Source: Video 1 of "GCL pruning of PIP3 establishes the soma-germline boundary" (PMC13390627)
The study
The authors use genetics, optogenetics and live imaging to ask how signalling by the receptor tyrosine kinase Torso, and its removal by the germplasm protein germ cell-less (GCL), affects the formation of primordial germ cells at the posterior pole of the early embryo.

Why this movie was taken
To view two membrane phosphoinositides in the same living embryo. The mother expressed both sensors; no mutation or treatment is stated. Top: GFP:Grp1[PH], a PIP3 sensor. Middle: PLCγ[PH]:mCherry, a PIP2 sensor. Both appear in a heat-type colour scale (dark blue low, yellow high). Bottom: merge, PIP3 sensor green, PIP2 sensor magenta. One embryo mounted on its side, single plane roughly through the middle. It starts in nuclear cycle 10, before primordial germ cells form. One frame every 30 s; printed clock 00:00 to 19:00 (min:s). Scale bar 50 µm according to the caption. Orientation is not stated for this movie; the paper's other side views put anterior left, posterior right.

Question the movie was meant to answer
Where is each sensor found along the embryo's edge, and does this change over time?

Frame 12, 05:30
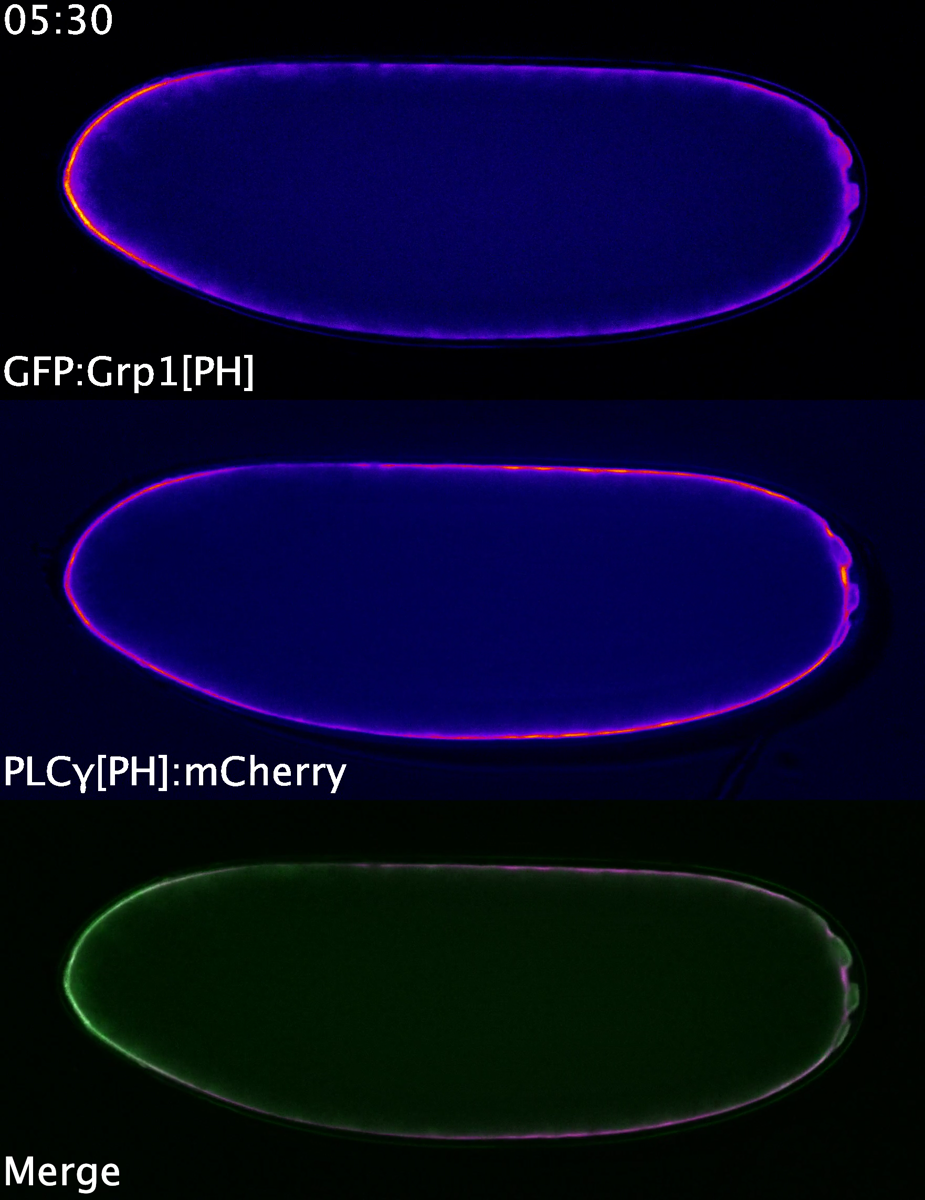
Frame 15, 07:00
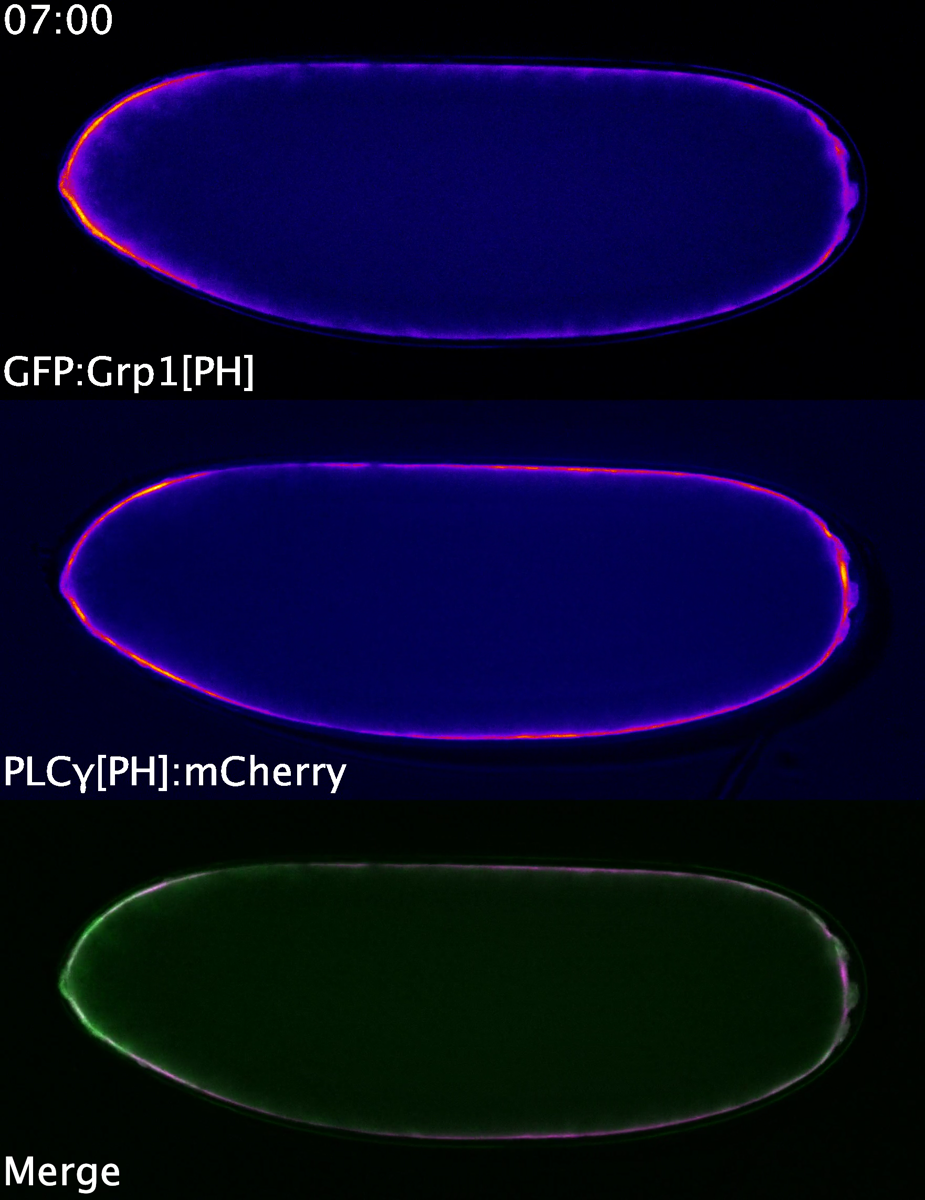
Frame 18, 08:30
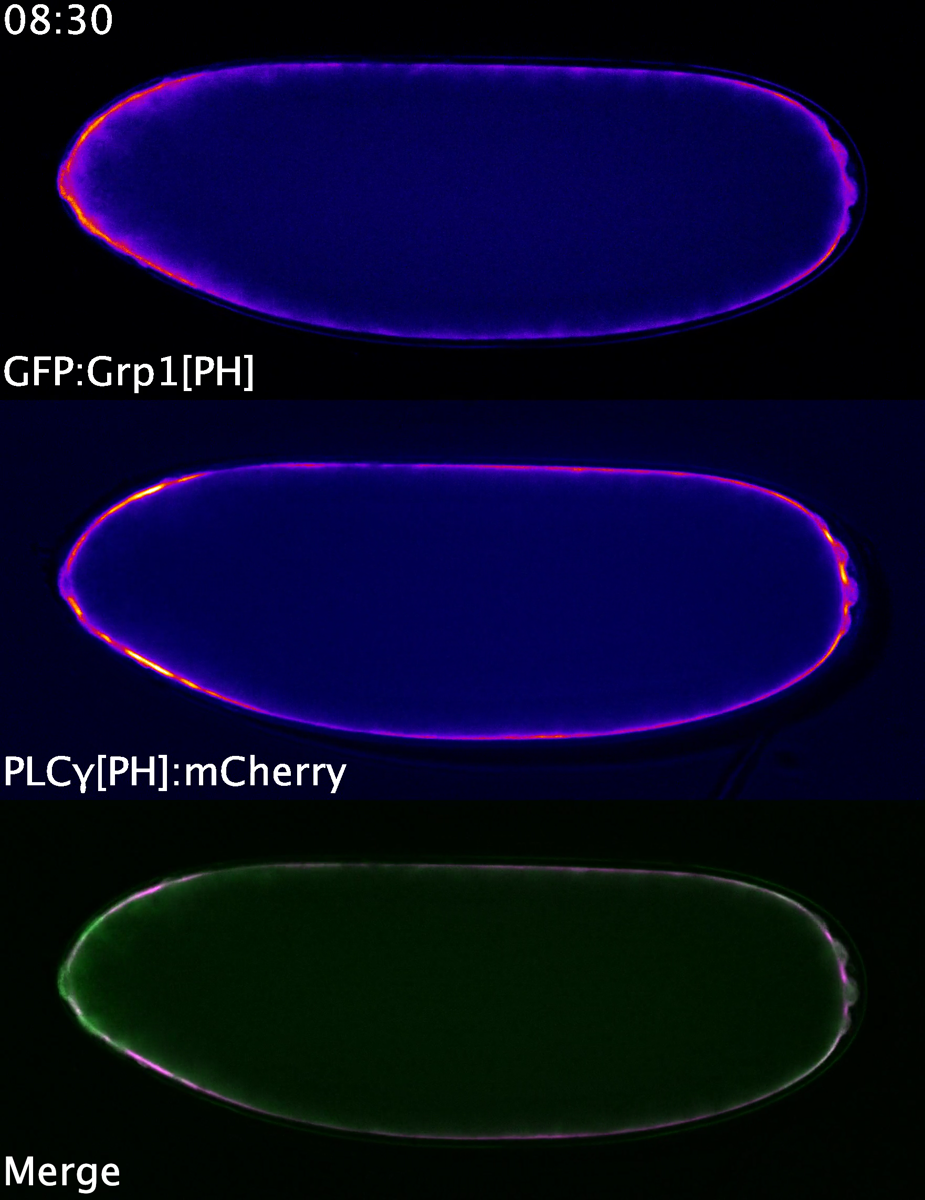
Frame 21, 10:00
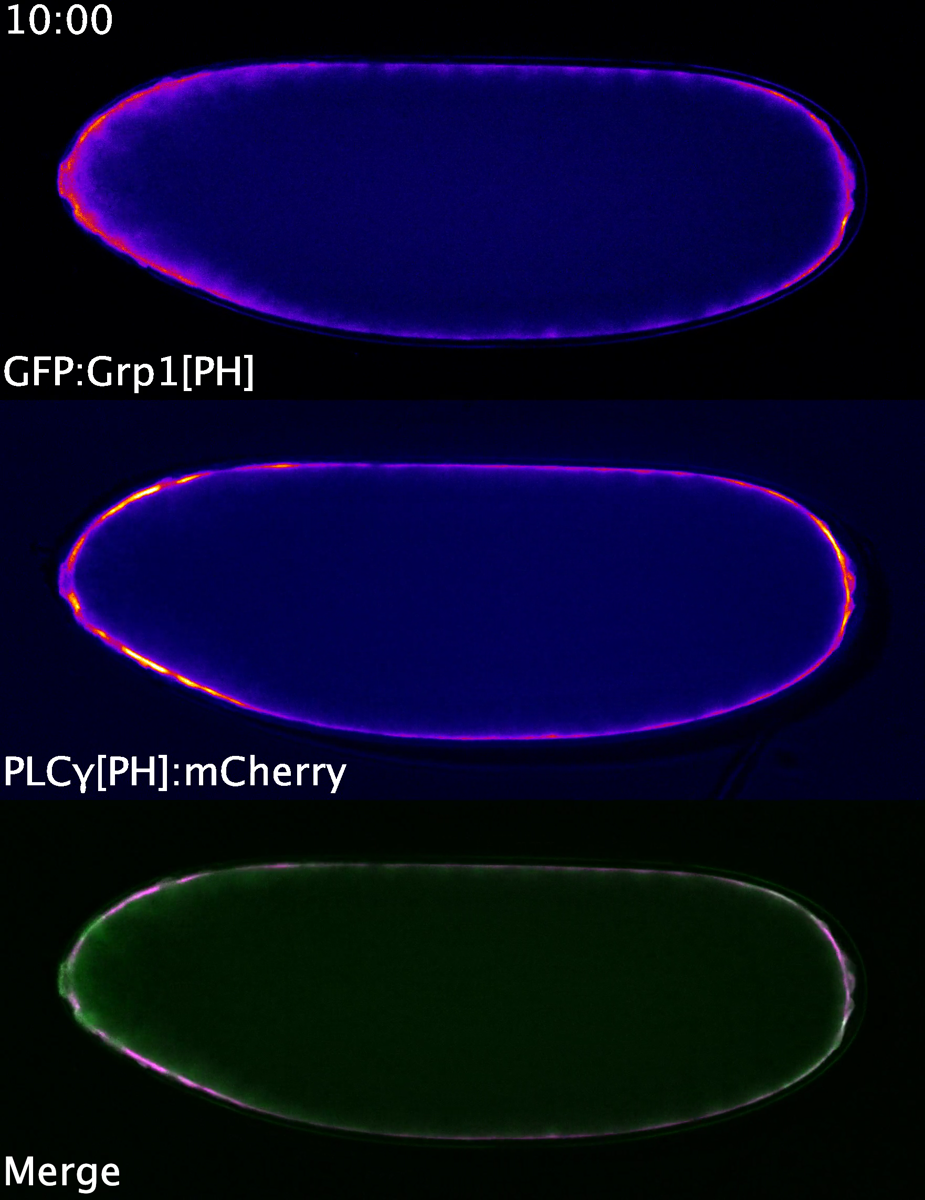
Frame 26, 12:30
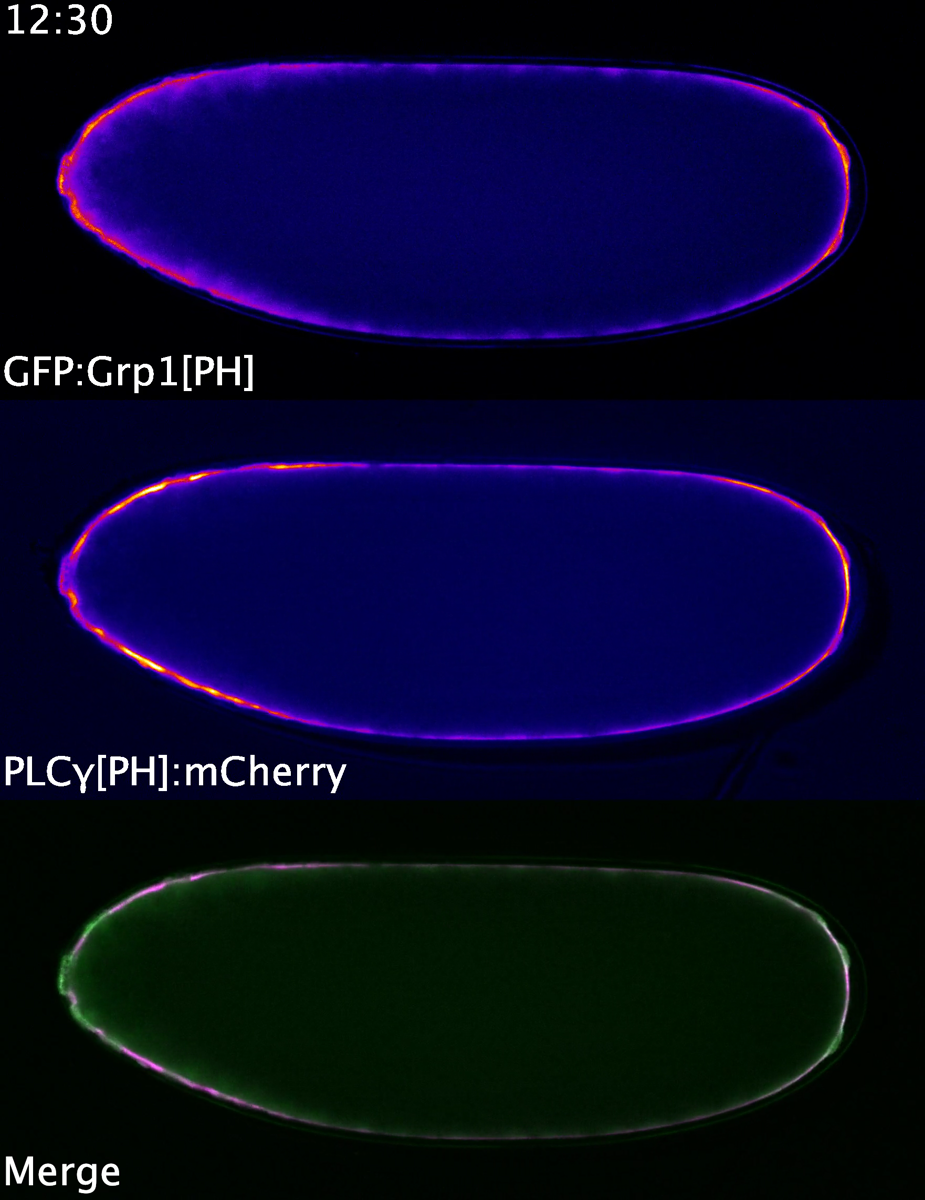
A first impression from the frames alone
A standing PIP3 cap persists while PIP2-rich cortex is carried back and forth through it. Seen: PIP2 streaks move toward the anterior from about 04:30 to 10:30, then move posteriorly from about 11:30, leaving the shoulders PIP2-poor. The PIP3 cap stays around the tip throughout, although fine PIP3 features on the flanks slide with the cortex. A lipid domain carried passively should shift or smear with its membrane, so the cap probably needs continual local synthesis, restricted removal, or a source anchored outside the moving cortex. Established: Torso ligand activity is restricted at the poles by extracellular cues, which could provide a fixed source. Inference: PIP2 behaves more like a passenger of the flow and PIP3 more like a position-locked steady state. This movie does not test the link to Torso. The cap also broadens and dims late, so it is not perfectly fixed.

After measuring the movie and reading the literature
Lasting PIP3 cap not shown to be fixed
In one fly embryo the cortex slides back and forth while a PIP3-rich cap persists at the front tip, but the cap sits where the cortex hardly moves and neither of its edges stays still, so the movie does not show that the cap is held in place.

Decisive tests are missing: a neutral membrane marker, lipid turnover, and torso, torso-like or PI3-kinase perturbation in whole embryos. Everything below rests on one embryo in one plane.

The first reader saw a PIP3 cap that stays at the anterior tip while PIP2-rich cortex is carried through it, and inferred that a fixed source locks PIP3 in position.

The movement is real. Streaks in both sensors slide away from the tip to about 3 min, towards it until about 10.5 min, and away again, at up to 9-12 pixels per frame. Anterior PIP2 falls, rises and falls while the flank does the opposite and the whole-edge mean stays level. The PIP3 cap is present throughout.

Locking is not shown. Streaks in both channels move at the same speed inside the cap (r=0.95), and the flow almost vanishes at the tip, so a cap centred there would seem to stay put regardless. Neither cap edge is stationary. The top edge follows the flow in 11 of 12 analysis settings, with slopes of 0.75-0.89, above the maximum of 0.67 from 20 synthetic fixed caps.

The opposite claim, that the cap is simply carried, also fails as a general statement. The bottom edge gives inconsistent slopes (-0.88 to 0.98), spreads against the flow at 6-10.5 min, and gives negative coefficients in 4 of 4 profile tests. Local gain of PIP3 at the margins is therefore possible. My best reading is a mixture: a stagnation point, transport on one side, and local change on the other.

The supposed contrast, passive PIP2 against renewed PIP3, is not supported near the tip. In 10 of 10 patches within 155 pixels, PIP2 changes more than 1.5 times the estimated area change in both directions; PIP3 does so in 0 of 10. Over 20 patches the PIP2 count is 13. Membrane wrinkling at maximum compression is visible, so some brightness change is probably geometric; the cause is untested.

The source paper already reports the observation in words and raises bunching as a caveat. It also notes that terminal PIP3-sensor signal persists in torso and torso-like embryos. Figures 6, 7, S3, S4 and S5 contain no anterior flow analysis. Fly cortical flows and topology artefacts of PIP2 sensors are known.

Verdict: real, already in the paper; position locking not supported, local renewal not excluded.

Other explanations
1. Position-locked cap (first reader). For: cap lasts 39 of 39 frames; bottom-edge tests do not support carrying. Against: both edges shift by tens of px or more, top edge moves with flow in 11 of 12 settings, and the tip is a stagnation point. Strict locking about 10%; ongoing local renewal combined with transport is plausible and not excluded (about 40%).
2. Fully carried PIP3 cap. For: top edge, internal streaks. Against: bottom edge and 4 of 4 bottom profile coefficients; margin patches gain PIP3 beyond area change. About 15%.
3. Bunching or folding changes brightness. For: wrinkles at frame 23; in C. elegans topology explains apparent PIP2 domains. Against as sole cause: the two sensors change by different factors in the same patches. Likely contributor, about 70%.
4. Cyclic local PIP2-sensor gain. For: 10 of 10 patches within 155 px of the tip change more than 1.5 times the area estimate in both directions. Against: only 13 of 20 over the full range, no neutral marker, and depth/resolution and display effects. About 35%.
5. Focus drift, bleaching, bleed-through. Stable whole-edge means and opposite anterior/flank phase argue against; under 5% for the main pattern.

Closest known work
Nearest: PMC13390627 (source, opened). Same observation stated in words. Left as new here: only the measurement in one embryo (flow, edge tracking, patch changes), not a new phenomenon.
PMC10645513 (opened): cortical contractions drive flows in Drosophila embryos, mainly cycles 4-6; no phosphoinositides.
PMC6679585 (opened): in C. elegans, membrane topology creates apparent PIP2 domains; same caveat.
PMC10238861 (abstract only): PAR proteins share advection speed yet segregate differently; analogous logic.
PMC12839969 (abstract only): cyclical membrane remodelling in syncytial fly embryos.
PMC10622894 unavailable. Kilwein et al. 2025 known only through the source paper.

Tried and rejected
A simple 'cap is carried' reading: rejected as general, since only 1 of 2 edges follows. Single-seed synthetic control (0.25 for a fixed cap) replaced by 20 seeds, which showed a much wider range (-0.94 to 0.67). The profile test is weak because fixed-cap controls already reach 0.87-0.92. Whole-profile correlation cannot discriminate for PIP3. Area-only explanation of PIP3: holds near the tip (0 of 10 patches exceed 1.5 times area in both directions) but not at the margins. Repeated frames and bleaching: no sign. Clipping is small: at 11 min 4% of anterior edge positions in PIP2 and 0% in PIP3 are near the top of the scale. Two scripts stopped on coding errors and were rerun. Searches found no separate paper on phosphoinositide caps carried by fly cortical flow.

